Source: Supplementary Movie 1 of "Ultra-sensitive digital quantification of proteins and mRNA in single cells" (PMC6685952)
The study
The authors build an automated microfluidic device that counts protein and mRNA molecules in single mammalian cells by digital proximity ligation assay, and can be combined with live imaging. One protein they measure is TNFR1, a membrane receptor for TNF-α that activates the NF-κB pathway, in several human cell lines.

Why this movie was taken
It is a separate live-cell experiment to accompany the TNFR1 measurements in HEK293T (human embryonic kidney) cells. The cells carry p65-DsRed, a fluorescent fusion of the NF-κB subunit p65, shown here in grey; where the signal sits in the cell is the usual readout of pathway state. Cells were grown on a fibronectin-coated chamber slide, not in the microfluidic device, and kept at 37 °C and 5% CO2. Mouse TNF-α was added at a high dose (given as 8.3 µg/ml). Single panel; images were acquired every 10 min. The file has 143 frames. The frame at which TNF-α was added is not stated, and no clock or scale bar is visible in the frames supplied.

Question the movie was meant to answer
Does the amount or location of p65-DsRed in HEK293T cells change over time with high-dose TNF-α, and if so, when and in which cells?

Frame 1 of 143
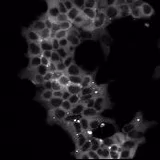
These HEK293T cells hold NF-κB in its resting, cytoplasmic state: p65-DsRed fills the cytoplasm of nearly every cell and leaves the nuclei as dark ovals. The cells form a connected sheet on fibronectin, with gaps and thin spread margins.

In resting cells generally, IκB proteins bind p65 dimers, masking their nuclear localisation signal and favouring export. When TNF-α engages TNFR1 (mouse TNF-α is known to bind the human receptor), a receptor complex activates the IKK kinase, IκBα is phosphorylated and degraded, and freed p65 enters the nucleus within tens of minutes. p65 then induces IκBα, which pulls it back out, and A20, which dampens IKK. The experiment asks whether a high dose drives this shift, and in which cells. With 10 min between images, a first wave of entry should span only a few frames.

Expression varies modestly between cells. A few nuclei, mostly in the crowded, brighter regions, look greyer; overlapping cytoplasm probably explains this, though slight basal nuclear p65 is possible. The intense puncta are probably DsRed aggregates, lysosomal accumulations or dying-cell remnants, not nuclear p65. Since the time of TNF-α addition is unstated, this frame shows only that most cells have not responded, either before stimulation or too soon after it.

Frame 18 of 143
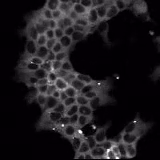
NF-κB stays in its cytoplasmic state in almost all of these cells over about 170 min: p65-DsRed still surrounds darker nuclei, and no cohort of cells shows nuclei brighter than their cytoplasm. Around frames 7–13, nuclei in the crowded upper and middle sheet grow somewhat greyer, the typical nucleus-to-cytoplasm ratio rising from about 0.30 to 0.38 before returning to 0.30 by frame 18. Cells in the lower third do not share it, and the free margins stay sharp, so neither a sheet-wide TNF-α response nor simple whole-field defocus fits well. Cytoplasm piling over nuclei as cells crowd is the likeliest cause, though weak, brief entry in some cells cannot be excluded.

One cell at the sheet's upper tip does change: its dark nucleus, still clear at frame 15, is replaced by a near-uniform, rounded signal. It is probably rounding for mitosis, when nuclear envelope breakdown mixes p65 throughout the cell, though p65 entry or defocus is possible.

Meanwhile the cells remain motile. They narrow the lower gap to about half its area, extend thin margins outward, and smooth the edge of the larger opening, whose thin cellular border has retracted.

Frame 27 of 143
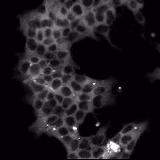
NF-κB remains cytoplasmic across the sheet for another 90 min or so: p65-DsRed still outlines dark nuclei, with no shared wave of entry. What changes is individual cells, out of step with one another.

In the lower left of the sheet, one cell loses its dark nucleus by frame 21, swells into a uniform disc, appears as two adjoining grey bodies by frames 23–24, and dark nuclei occupy that area again by frames 25–27. This sequence fits mitosis: envelope breakdown mixes p65 with the nucleoplasm, then the daughters rebuild nuclei that exclude it. The rounded cell at the upper tip gives way to smaller cells with darker nuclei, supporting the earlier mitosis reading. Another rounded, uniform cell near the left margin is probably in division too.

Near the bottom, unusually bright cells bead and condense by frame 24 into an intense granular mass. They are probably dying, perhaps by apoptosis; TNF-α or reporter overload could contribute, but neither is shown here.

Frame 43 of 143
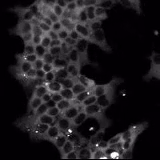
NF-κB stays sequestered in the cytoplasm through about seven hours of recording: nearly every nucleus still excludes p65-DsRed, and no group of neighbours fills its nuclei together. A strong, synchronous TNF-α response would normally last longer than the gaps between these views, so one is unlikely to have been missed here. TNF-α may still be absent, or these cells may barely shift the reporter, perhaps because p65-DsRed exceeds what the pathway can release.

The sheet keeps proliferating. At the upper-right edge one cell gives a nearly complete mitosis: it loses its dark nucleus and rounds at frame 36, carries a thin dark central line at 38–39, as chromosomes at metaphase would, is two grey bodies at 41, and small dark nuclei stand there by 43. In the lower-right group a cell turns uniform between frames 27 and 28, shows a dark band at 29–30 and gives way to small nuclei by 32–33. The uniform cells near the left margin and beside the large opening also give way to dark nuclei, so they are probably mitoses too.

Cells crowd into the large opening from above, narrowing it, while the lower gap widens again. The probable dying mass compacts into two dense bodies by frame 32, while neighbouring cells remain intact with cytoplasmic p65, so its death has not visibly spread.

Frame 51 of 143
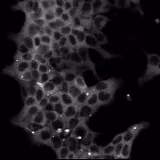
P65-DsRed stays cytoplasmic in nearly all of these cells for another 80 min, so NF-κB still shows no shared activation. Two neighbours beside the large opening have greyer nuclei by frames 50–51, but adjacent cells keep dark ones. Slight p65 entry there is possible, though overlapping cytoplasm or cell rounding would look the same.

The sheet meanwhile remodels its edges. The lower gap shrinks until a cell with a dark nucleus occupies its place, while the thin bridge on its outer side withdraws by frame 50. Probably actomyosin tension pulls this margin in as cells crawl inward. Across the large opening, cells extend a thin process that links its two sides.

One cell in the upper left greys from about frame 46, is uniform at 49–50 and has lost that disc by 51, when a smaller nucleus begins to show in its place. It has probably been through mitosis, though neighbours may have moved in. In the lower left, a faint patch becomes a bright compact body by frame 46, perhaps another dying cell or debris moving into focus. The large dense remnant leaves at the field's lower edge, and the cells beside it look intact.

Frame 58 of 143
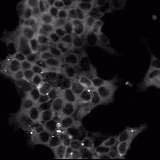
NF-κB stays in its cytoplasmic state across the sheet for another 70 min, with p65-DsRed still surrounding dark nuclei and no shared wave of entry. The two grey-nucleus cells that stand out, one at the edge of the large opening and one beside the bright puncta, instead build brighter cytoplasmic rims by frames 57–58. Their nuclei do not exceed that rim, so rounding or weakened adhesion, with cytoplasm stacked around the nucleus, explains them better than p65 entry.

Beside the lower edge of the opening, a cell whose nucleus is still dark at frame 57 is uniformly grey at frame 58. Loss of exclusion within about 10 min in one cell alone suggests nuclear envelope breakdown at mitosis, though a focus shift is possible.

Cells also fill the small gap enclosed by the thin process by about frame 55, probably by spreading along it. In the lower left, a marginal cell shows scattered bright granules beside a dark nucleus. Granules were already there before frame 51 and the cell keeps its outline, so they look more like lasting vesicles or engulfed debris than the start of blebbing.

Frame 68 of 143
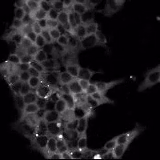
NF-κB stays cytoplasmic in most cells, and the cell at the sheet's protruding tip now loses exclusion in a sequence that fits mitosis. Its nucleus is dark at frame 59 and gone at 60, a thin oblique dark line lies in the uniform cell at 61–62, as chromosomes at metaphase would, and small dark nuclei stand between two pointed protrusions by 67–68. The cell stays angular rather than rounding, perhaps because it remains anchored by its long processes.

Two other uniform areas are less clear. A broad patch deeper in the sheet lasts from about frame 61 to 68. The edge cell I read as mitotic at frame 58 stays grey for roughly an hour or more without rounding or clear daughters, so that reading weakens; a small dark gap beside it reaches nuclear size by frame 68. Partial p65 entry is possible, but no nucleus outshines its cytoplasm, and cytoplasm spread over nuclei would look the same.

The bright-rimmed cell beside the puncta keeps its dark nucleus while a bright, beaded strand appears alongside it by frames 61–66, then gives way to granules. The strand is probably a retracting process or dying-cell fragments.

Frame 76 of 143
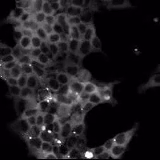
NF-κB still shows no shared activation over these 80 min: p65-DsRed surrounds dark nuclei through most of the sheet, and the exceptions follow the cell cycle better than a cytokine response. In the lower left, one cell forms a uniform, rounded disc by frame 73, and a close pair of small, dark nuclei occupies its place by frames 75–76. This fits division, with p65 excluded again as the daughters rebuild their nuclear envelopes.

Two other cells lose their nuclear contrast by frame 75, one rounding up beside the large opening and one along the sheet's lower free edge. Both are probably entering mitosis, though no daughters are visible yet. The broad uniform patch at the left margin gives way to cells with dark nuclei. Neighbours close the nucleus-sized gap below the tip within about 40 min, by frame 72.

At the protruding tip, cells fill the notch between the two points, leaving a blunter front, and from about frame 71 p65-DsRed brightens between and beside their dark nuclei. This brightening stays in the cytoplasm, probably where crowded cells pile up. The bright-rimmed cell loses its continuous rim by frame 76 while its granules cluster on one side, perhaps because it is degenerating, although a focus change could contribute.

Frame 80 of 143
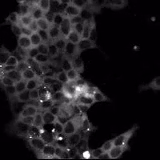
NF-κB stays cytoplasmic across most of the sheet over these 40 min, while the brightening at the protruding tip accelerates. The patches that began there by about frame 71 merge into coarse, bright clumps, whose area grows by about half between frames 76 and 79. By frame 80 they partly curve around a dark nucleus, so this is not p65 entry. New synthesis and DsRed maturation would probably be too slow for this 30-min step. More probably one or more cells contract or die, piling up cytoplasm, or a bright cell or its fragments settle on the sheet. The tip's upper point also withdraws, which fits contraction.

Beside the large opening, the rounded cell loses its disc shape at frame 78, and smaller cells with dark nuclei occupy the area by frame 80, supporting the mitosis reading. The uniform cell along the lower free edge instead becomes angular without dividing, which weakens my mitotic reading there.

Near the lower-left puncta, a black oval opens by frame 78 and persists, perhaps a gap left by a shrinking cell or a large vacuole.

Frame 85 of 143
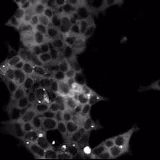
NF-κB remains cytoplasmic in most cells over these 50 min, with no shared p65-DsRed entry, while individual cells lose and regain nuclear exclusion. Two cells change within two or three frames: one in the upper left, whose dark nucleus had a bright rim at frame 80, and one on the upper edge of the open area. By frame 83 both areas are nearly uniform, with faint darker bands. The bands could be condensed chromosomes excluding p65 during mitosis, but folded or overlapping cytoplasm is possible. Below the tip, the broad uniform patch gives way to small dark nuclei by frames 84–85, probably after division, though neighbours may have moved in.

At the tip, the bright p65-DsRed stays as extensive as at frame 80, but dark nuclei become distinct within it, one of them ringed by bright cytoplasm at 81–83. This favours living cells with piled-up cytoplasm over death there, although bright fragments could also lie on them. The lower-left black oval roughly triples in area and becomes wider than a cell's nucleus, favouring a gap over a vacuole; neighbours may be pulling away from a dead cell, though a non-expressing cell could occupy it.

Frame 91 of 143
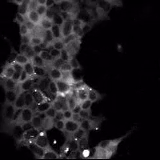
NF-κB stays cytoplasmic in most cells over this hour, while one cell beside the black oval shows entry into mitosis frame by frame. Its large nucleus excludes p65-DsRed at frame 85, turns patchy at 86 and is lost in a rounded, uniform disc at 87, as expected when the nuclear envelope breaks down. A dark central band then forms at frames 88–90 and remains faintly at 91, most likely chromosomes aligned at metaphase and excluding p65. It repeats the sequence seen in the rounded upper-right cell hours earlier and strengthens the chromosome reading of the two banded cells above, although the upper-edge cell still shows no clear daughters.

The separate lower-right group changes differently. Its cells pull back toward their base, leaving a thin trailing process, and by frames 90–91 several lose nuclear contrast together while their signal brightens. Contraction stacking cytoplasm over nuclei probably explains this; p65 entry is possible, but no distinct bright nuclei appear.

At the tip, cells keep dark nuclei as the bright signal narrows into patches between them, so it remains cytoplasmic.

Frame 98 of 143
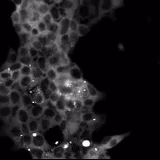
NF-κB remains cytoplasmic through these 70 min, and two sites of ambiguous signal now argue against p65 entry. The cell beside the black oval keeps its rounded form and faint dark band until frame 93, loses the disc by 95, and small dark nuclei occupy its place by 97. This fits chromosome separation and daughters that again exclude p65-DsRed. Across the oval, a cell with a large dark nucleus at frame 96 is uniformly grey at 97–98, probably the next to enter mitosis.

In the lower-right group, one cell elongates outward and shows a clear dark nucleus by frames 96–98, supporting contraction rather than p65 entry there.

At the tip, a nucleus still distinct at frame 95 is obscured at 96 by many fine granules, which persist. This weakens my reading of the cells there as living and merely piled up: one may be fragmenting, perhaps by apoptosis, though vesicles or reporter aggregates moving over it are possible. TNF-α cannot be assigned as the cause.

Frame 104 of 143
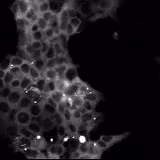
NF-κB stays cytoplasmic across the sheet for another hour, and nuclear exclusion of p65-DsRed is again lost and regained one cell at a time. The uniform cell across the black oval stays grey through about frame 102, then dark nuclei appear within its area at 103–104. About an hour without exclusion fits mitosis and nuclear rebuilding, though neighbours may have moved in. On the oval's other side, a cell with a large dark nucleus at frame 99 is uniformly grey at 100 and remains so, probably having entered mitosis.

At the tip, the fine granules give way to coarser patches, and dark nuclei stand clear among them by frame 104. The cells there therefore seem largely intact, which weakens my suggestion of fragmentation; vesicles or reporter aggregates shifting around nuclei fit better.

Dim, spreading cells narrow the oval, so the gap is probably closing, while a second dark area opens beside it. In the lower-right group, the elongating cells now show two dark nuclei, further arguing against p65 entry there.

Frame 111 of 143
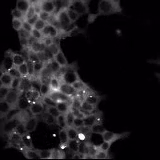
NF-κB stays cytoplasmic through another 70 min: p65-DsRed surrounds dark nuclei across most of the sheet, with no shared entry. Left of the black oval, a cell with a large dark nucleus becomes a uniform, rounded body by frame 107 and remains so at 111, with faint dark markings at its centre from about 108. This fits nuclear envelope breakdown and condensed chromosomes, though no daughters are visible yet. The cell beside the oval that turned uniform at frame 100 loses its disc by 106, but its daughters cannot be told from neighbours.

The sheet instead remodels its gaps. The black oval expands about threefold, most clearly from frame 107 onward, into ground that dim cells had covered, so my reading that it was closing was wrong. Those cells probably retracted or detached as tension pulled the rim outward. The second dark area fills with cells containing dark nuclei, while cells along the lower free edge come to join the lower-right group, enclosing the notch between them as a new gap.

At the tip, bright material gathers into two patches flanking an elongated nucleus, still outside it. Along the open area's upper edge, a spread margin contracts into a compact body by frame 110.

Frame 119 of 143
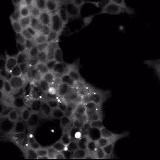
NF-κB stays cytoplasmic across the sheet for another 80 min. Some nuclei in the crowded upper region look greyer, but none outshines its cytoplasm.

At the tip, the upper bright patch contracts into a compact, rounded body by frames 114–115 and stays round, while the lower patch resolves into a chain of puncta. The body is about nucleus-sized but replaces cytoplasmic signal outside the nucleus, so it is not p65 entry. A cell or cell fragment is probably condensing and dying, which revives the fragmentation I had discounted. To its left, the granular cell collapses to one side by frames 115–116 and a dark cleft opens beside it, supporting degeneration. TNF-α could contribute, but neighbours keep dark nuclei and intact outlines.

Left of the black oval, the rounded cell gives way to smaller cells with dark nuclei by frame 118, supporting mitosis. The oval itself becomes rounder without closing, probably because tension evens out its cellular rim.

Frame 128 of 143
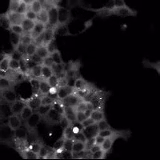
NF-κB remains cytoplasmic for another 90 min. Some nuclei are grey in the crowded upper region, where the typical nucleus-to-cytoplasm ratio reaches about 0.5 but the cytoplasm is brightest too, as expected if cells pile up. None outshines its cytoplasm, and the shared entry expected of a strong TNF-α response is still missing.

The clearest change is in the cell layer beside the granular cell. The dark cleft there widens irregularly through frames 121–123, then becomes a smooth, round gap larger than a nucleus by frames 127–128, with granules lining its lower rim. Neighbours probably pulled back under tension as adhesion failed, although an unlabelled cell could occupy the space. The cell between this gap and the compact bright body keeps a dark nucleus, so degeneration, if real, has not spread to it. Above the gap, a cell whose large nucleus is dark at frame 127 is uniformly grey at 128, probably entering mitosis.

Around the older black oval, dim margins push in from above and reshape it, but do not close it. This suggests crawling and retraction in near balance, rather than the simple evening of tension I proposed.

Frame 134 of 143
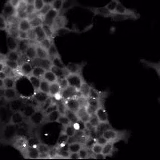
NF-κB stays cytoplasmic through another hour: p65-DsRed outlines dark nuclei across most of the sheet. Nuclei in the crowded upper region and near the bright bodies remain grey, but none outshines its cytoplasm, so slight entry cannot be told from overlapping cytoplasm.

One cell bordering the thin process at the top keeps a dark nucleus until frame 132, then becomes nearly uniform and bulges outward by 133–134. Loss of exclusion in this cell alone fits mitotic entry, though rounding or defocus could look similar. The uniform patch above the granule-lined gap gives way to small dark nuclei at frame 134, about an hour after it lost its own, perhaps after division.

The thin process itself slackens: the compact body on it flattens into the strand by 129–130, and its link to the neighbouring island thins to a faint, beaded thread.

The older oval narrows as cells with clear dark nuclei occupy its upper side. Its ragged margin becomes straight by frame 132, then curved and sharp by 134, so crawling and tension in the rim probably act together. The compact bright body persists with intact neighbours, suggesting an inert remnant.

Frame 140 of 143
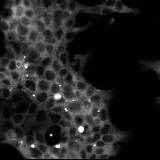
NF-κB stays cytoplasmic for another hour, with p65-DsRed excluded from most nuclei, while the sheet repairs itself. The granule-lined gap shrinks steadily from about frame 135 and is down to a small dark remnant by 140, as a neighbouring cell with a dark nucleus moves into its place. Crawling plus rim contraction probably closes it. Such quick closure argues against the lasting loss of adhesion I suggested, and an unlabelled resident cell is now less likely.

Above the gap, the granular material gathers into a rounded cluster with ring-like outlines by frames 136–138, then scatters among cells with dark nuclei by 140. A dying cell breaking up, its fragments perhaps being engulfed, fits best, though vesicles redistributing in a living cell are possible.

At the top, the thin process loses its thread to the neighbouring island by frame 137 and is drawn back to a short stub by 139, as expected once its far anchor gives way. The bulging uniform cell beside it gives way to cells with dark nuclei by frames 138–140, supporting mitosis, though crowding neighbours could contribute. The older oval also narrows from its left side, while the compact bright body persists.

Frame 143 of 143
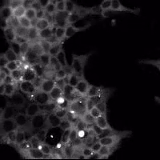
NF-κB ends the recording as it began, with p65-DsRed held in the cytoplasm around dark nuclei. A large nucleus between the two compact bright bodies and several in the crowded upper region stay grey, but their rims remain brighter. A pale spot over one nucleus at frame 142 is gone at 143, so it is probably overlying or infolded cytoplasm.

Cells close the last remnant of the granule-lined gap, leaving granules among intact neighbours, while the older oval persists at about a third of its largest area. At the top, a dim margin spreads between the bridge and the process below it, narrowing the notch.

Over nearly 24 hours, exclusion was lost mostly in single cells, often in sequences fitting mitosis, and no shared, sustained p65 entry was visible. The study's movie description calls these cells insensitive to high TNF-α and reports TNFR1 below its detection limit in them, so scarce receptor is the likeliest cause. This need not hold for every 293T culture, since in other work TNF-α drove p65 into 293T nuclei within an hour [PMC4916443]. Without the addition time or a positive control, small or brief shifts cannot be excluded.

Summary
These HEK293T cells keep NF-κB in its resting distribution for nearly 24 hours: p65-DsRed fills the cytoplasm and is excluded from most nuclei at 0 h, 9.5 h, 14 h, 19.7 h and 23.7 h (frames 1, 58, 85, 119, 143). In cells generally, IκB retains p65 until TNF-α, through TNFR1 and IKK, triggers its degradation; freed p65 then enters the nucleus and induces its own inhibitors. No shared wave of entry appeared here.

Single cells lost and regained exclusion out of step, often in sequences fitting mitosis. Clear examples are an upper-right cell that rounded, carried a dark central line and split at about 6–7 h (frames 36–43), a tip cell at about 10–11 h (frames 59–68), and a cell beside the black oval at about 14–16 h (frames 85–97).

Meanwhile the sheet spread, covering about a quarter more of the field by the end, and remodelled. Cells filled several gaps, opened a large oval from about 13 h that peaked near 18.5 h and then shrank to about a third of that area, and closed a granule-lined gap between about 22.3 and 23.7 h. A few cells probably died, some leaving compact bright bodies among intact neighbours.

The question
The movie shows no shared, sustained nuclear entry of p65-DsRed at any time. The typical nucleus-to-cytoplasm ratio stays near 0.3–0.4 throughout, whereas cells that break down their nuclear envelope reach about 1 within one or two frames, so a strong sheet-wide shift would have been obvious. Two small rises, around frames 7–13 and 127–134, are strongest in the more crowded parts of the sheet, where cytoplasm overlaps nuclei. The amount per covered area also changes little: the typical signal stays within about 10% of its starting value, and the rise in total signal follows the growing sheet. Local brightening at the tip, which builds from about frame 71 and is strong by 79, stays outside nuclei.

The cells therefore respond weakly or not at all. The study's movie description calls them insensitive to high TNF-α and reports their TNFR1 readings below its detection limit, so scarce receptor probably explains this; excess reporter could also mask a small shift. Other 293T cultures did move p65 into nuclei within an hour of TNF-α [PMC4916443], so the insensitivity may be particular to this line or reporter. When TNF-α acted cannot be judged: its addition time is unstated, and no untreated or positive control for this reporter is shown. Small or brief shifts remain possible.

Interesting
1. Mitosis may mimic p65 activation. Nuclear exclusion disappears in uniform, usually rounded cells and returns in probable daughters (frames 36–43, 59–68, 85–97), with a dark line or band in between, as expected when the nuclear envelope breaks down and condensed chromosomes exclude p65. I am fairly confident for these cells, less so for those that turned grey without visible daughters. A histone marker would separate mitosis from true entry.

2. Gaps have different fates. A nucleus-sized gap near the tip closed within about 40 min (frames 68–72) and the granule-lined gap opened and closed within hours (frames 115–143), whereas the older oval grew, reshaped and narrowed without closing from frame 78 to the end. Crawling and rim tension may balance differently, or the oval's substrate may adhere poorly. The behaviour is clear, the mechanism a guess; actin imaging, myosin inhibition and fibronectin staining could test it.

3. Probable death stays local. A compact body formed by frames 114–115 and persisted to frame 143 beside intact cells, suggesting slow clearance. That it is a dead remnant is moderately likely; a link to TNF-α is unsupported. Caspase and membrane-permeability reporters, with and without TNF-α, would test both.

